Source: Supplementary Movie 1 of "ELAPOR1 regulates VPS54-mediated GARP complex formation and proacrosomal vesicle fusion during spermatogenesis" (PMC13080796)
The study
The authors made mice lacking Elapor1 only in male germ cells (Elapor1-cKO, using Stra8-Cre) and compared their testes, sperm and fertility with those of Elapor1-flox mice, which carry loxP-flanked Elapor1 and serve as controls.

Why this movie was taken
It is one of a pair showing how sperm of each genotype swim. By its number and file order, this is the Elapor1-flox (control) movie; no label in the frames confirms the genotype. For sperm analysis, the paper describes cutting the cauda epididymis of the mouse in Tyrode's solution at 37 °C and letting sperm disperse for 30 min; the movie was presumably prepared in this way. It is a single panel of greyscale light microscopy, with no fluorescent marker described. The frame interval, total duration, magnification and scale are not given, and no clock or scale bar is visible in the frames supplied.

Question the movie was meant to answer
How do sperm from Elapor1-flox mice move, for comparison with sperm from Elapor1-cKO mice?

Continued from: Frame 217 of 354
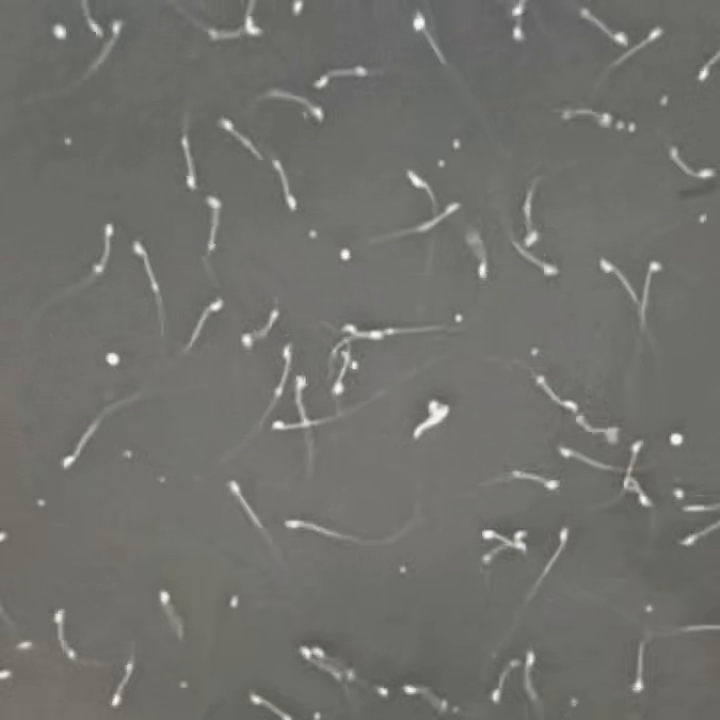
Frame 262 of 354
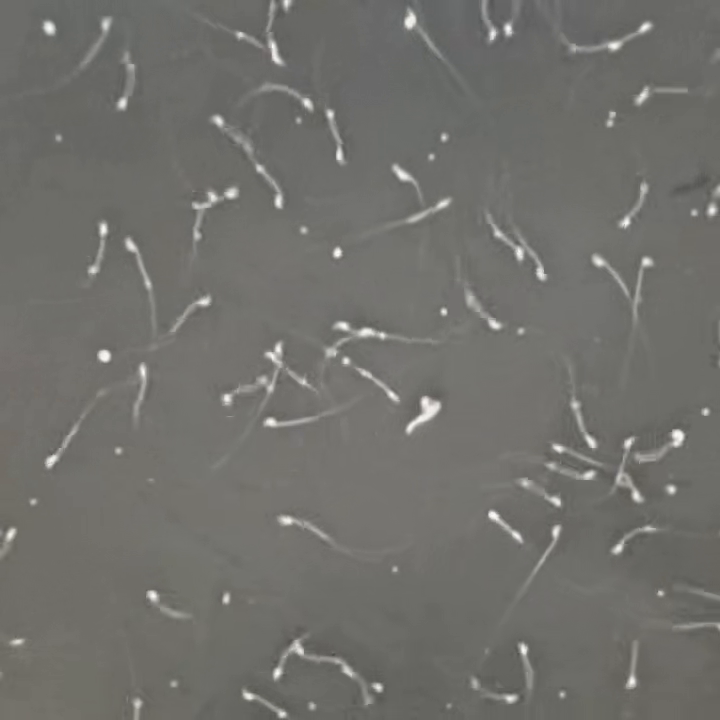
With the field held almost still, the free sperm show steady forward swimming, while others sweep their tails around heads that stay put. The fastest is the cell that left the S-shaped sperm's head: it swims up and across by over two head-and-midpiece lengths, swaying between slanted and upright. That sway is expected when alternating dynein-driven bends push a free cell and swing its head from side to side. Another, right of the crossed pair, gains about one length while its midpiece repeatedly straightens and arches. The hooked cell below the central horizontal sperm pulls away by about one length, so that contact did not hold it.

The S-shaped sperm is among the held ones. Its head is fixed, but its midpiece keeps flexing and its tail shifts, so its axoneme works and adhesion probably denies it travel.

Paths still curve. A sperm near the top turns counterclockwise from leftward to downward, and one at the left turns in the same sense until it meets a resting neighbour's head, suggesting lopsided bending or contact with the glass. The V-shaped pair still shows no beat, so motility varies between cells within one suspension.

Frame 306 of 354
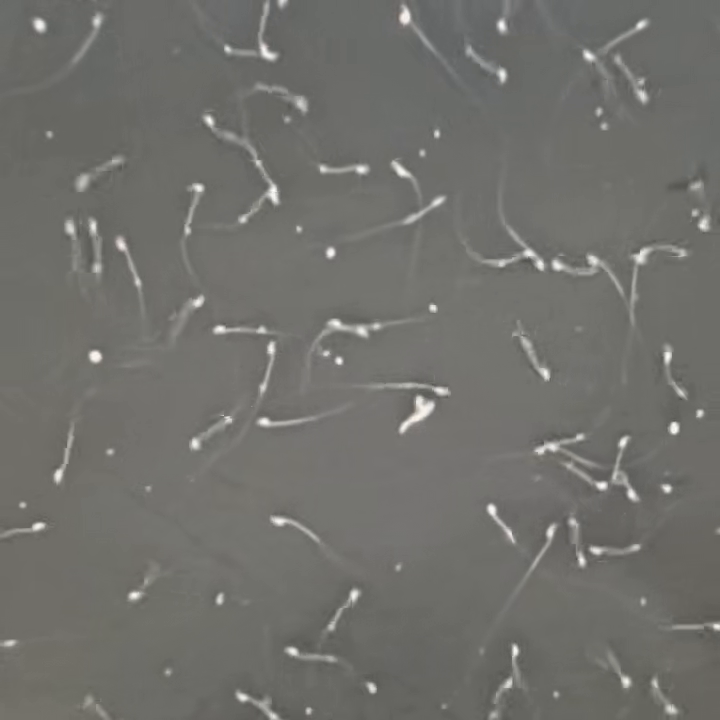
These free sperm keep turning their beats into sustained travel. The clearest swimmer climbs past the resting long sperm at the left and gains nearly three head-and-midpiece lengths, so brief contacts with neighbours do not stop it. Another, starting above the crossed group at right, moves rightward, then turns downward. Its midpiece arches one way and then the other, as expected when dyneins on opposite sides of the axoneme take turns. A sperm near the upper left turns clockwise from downward to leftward. Since the last interval's turns were counterclockwise, the bias probably belongs to each cell or its orientation at the glass.

The V-shaped pair is now a useful test: one swimmer pushes past its left head and another reaches its right head, yet neither cell of the pair changes shape or starts beating. They are probably immotile and stuck down. At lower left, a sperm swings its tail back and forth around a nearly steady head, consistent with tethering rather than a failed axoneme.

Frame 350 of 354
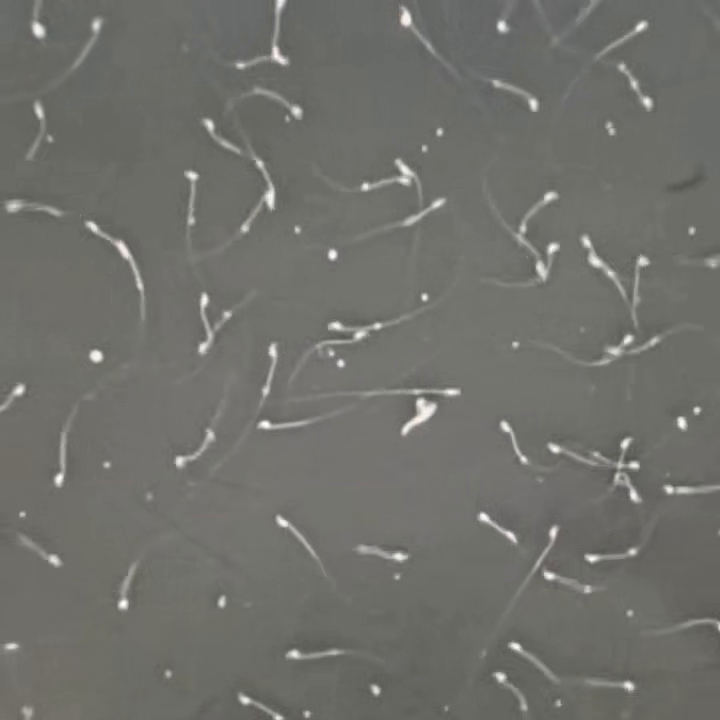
Control sperm keep swimming freely to the end of this sequence, and cells that meet mostly slide past or come apart. Near the V-shaped pair, one swimmer turns counterclockwise from downward to rightward and gains nearly two head-and-midpiece lengths, while another comes the opposite way and crosses it. Below the S-shaped cell at lower centre, a third turns clockwise as it advances about one length. Opposite turns at the same time again favour a bending bias set by each cell or by its orientation at the glass.

The S-shaped cell keeps its head fixed but goes on beating, its midpiece changing from arched to steep and back, so it is tethered rather than resting. In the crossed group at right, one sperm works free by nearly one length as its midpiece swings from slanted to steep, so its flagellum can overcome that contact. A swimmer also crosses from the V pair's right head past its left, yet the pair keeps its shape, strengthening my reading that both cells are immotile and stuck. The lower-left sperm still swings its tail around a head that barely moves.

This suspension thus holds progressive, tethered and still cells, but their proportions and speeds need proper counts.

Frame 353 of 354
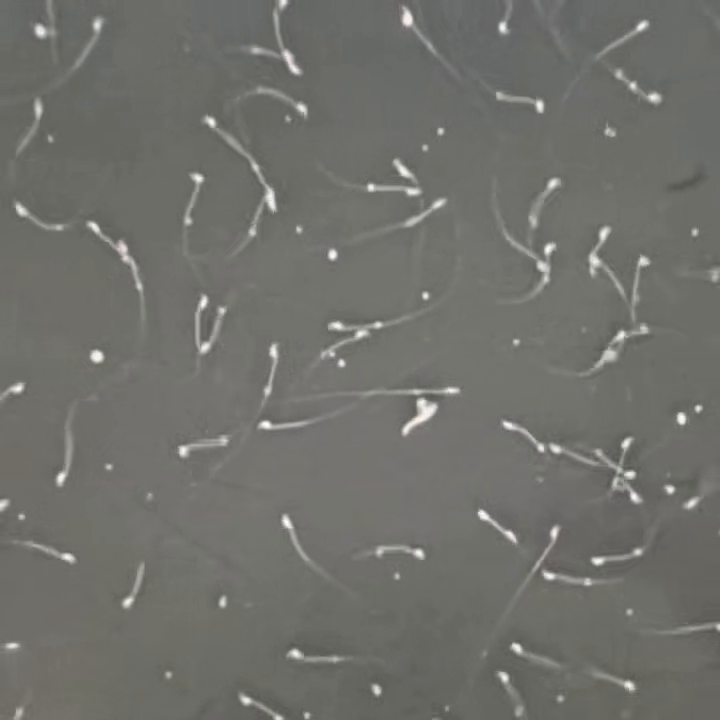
These sperm keep beating, and over this brief interval bending shows more clearly than distance gained. At the left, the cell beside the resting curved sperm changes from a slight upward arch to a downward curve, as expected if dyneins on opposite sides of the axoneme act in turn. A swimmer at lower centre goes from nearly level to arched while gaining roughly a third of a head-and-midpiece length. That is real propulsion, since round bodies and resting sperm barely shift.

The cell touching the V-shaped pair's left head swings well out of line with it, yet the V keeps its shape, again suggesting an immotile, stuck pair. Left of the crossed group, another sperm swings its midpiece flatter around a nearly steady head, consistent with tethering, though this is too short to prove it.

The control sample ends with active, mixed motility. Nothing here isolates ELAPOR1's role, which needs matched, timed measurements of knockout sperm.

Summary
Mouse sperm swim when axonemal dyneins slide microtubule doublets and the sliding becomes travelling flagellar bends; that mechanism is known from other work, while this movie shows its output. Times are frame numbers, because no interval is given, and about one frame in 13 repeats the one before. In frames 1–141, free sperm travelled along curved paths and others stayed still. Two cells pivoted around held heads in opposite senses, one through about a full turn. Crowded swimmers drew together and then separated.

Bulk transport hid swimming around frames 142–151, 168–177 and 199–205. The first two moves brought different cells into view; the third only shifted the same group. Short still windows (152–167, 178–198) showed reversing bends, mostly with less than half a length gained, but some cells pulled free of neighbours. One swimmer can be followed across the third move: from frame 183 it worked up to a neighbour's head, left it, and by 350 had covered more than eight head-and-midpiece lengths since 205. From 217 to 353 many other cells swept their tails around held heads, and still cells persisted to the end.

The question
The movie answers the question well in kind, though not in number. If these are Elapor1-flox sperm, as the supplement's file order says, many beat actively and swim forward on curved, swaying paths, freeing themselves from most contacts. Others beat with their heads held, and some show no beat. Frames 1–141 and 205–353 show this best.

The companion Elapor1-cKO movie makes the contrast plain. In still stretches of this movie, roughly a quarter to half of the bright spots that could be followed were moving; in the companion, 0 to 2 of about 30 to 60 were, and nearly every sperm held head and tail still, with only rare swimmers. This fits a severe motility defect without ELAPOR1. It is one movie of each kind, without a time scale, scale bar or matched density, so speed, beat frequency and motile fraction cannot be given, and the movies do not show how ELAPOR1 acts.

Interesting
1. Neighbouring swimmers turned in opposite directions at the same time (36–114, 306–350), and two tethered cells pivoted in opposite senses (1–141). In other work on mouse sperm, the head side facing the glass sets the direction of both circling and pivoting [PMC4354980], which would explain this. I am confident of the mixed turns, but head side is not visible here. High-speed imaging that resolves the hooked head would test it in this sample.

2. Some sperm carry a bright bead at the apparent end of the midpiece (205–217, still common at 353). It could be a remnant of the cytoplasmic droplet, which migrates to that junction and is usually tiny in cauda sperm [PMC9941515], or the junction itself. Higher-magnification DIC with a membrane dye would tell, and pairing bead presence with tracks would test whether it affects bending or speed.

3. The V-shaped pair stayed rigid while swimmers pushed past (205–353), whereas the S-shaped cell, also fixed by its head, kept beating. Stillness is therefore not explained by a held head alone. The V pair could be dead, short of ATP, structurally defective or stuck along the tail. Viability dye, ATP assays and reactivation of demembranated sperm with added ATP could distinguish these; non-stick chambers would test adhesion.

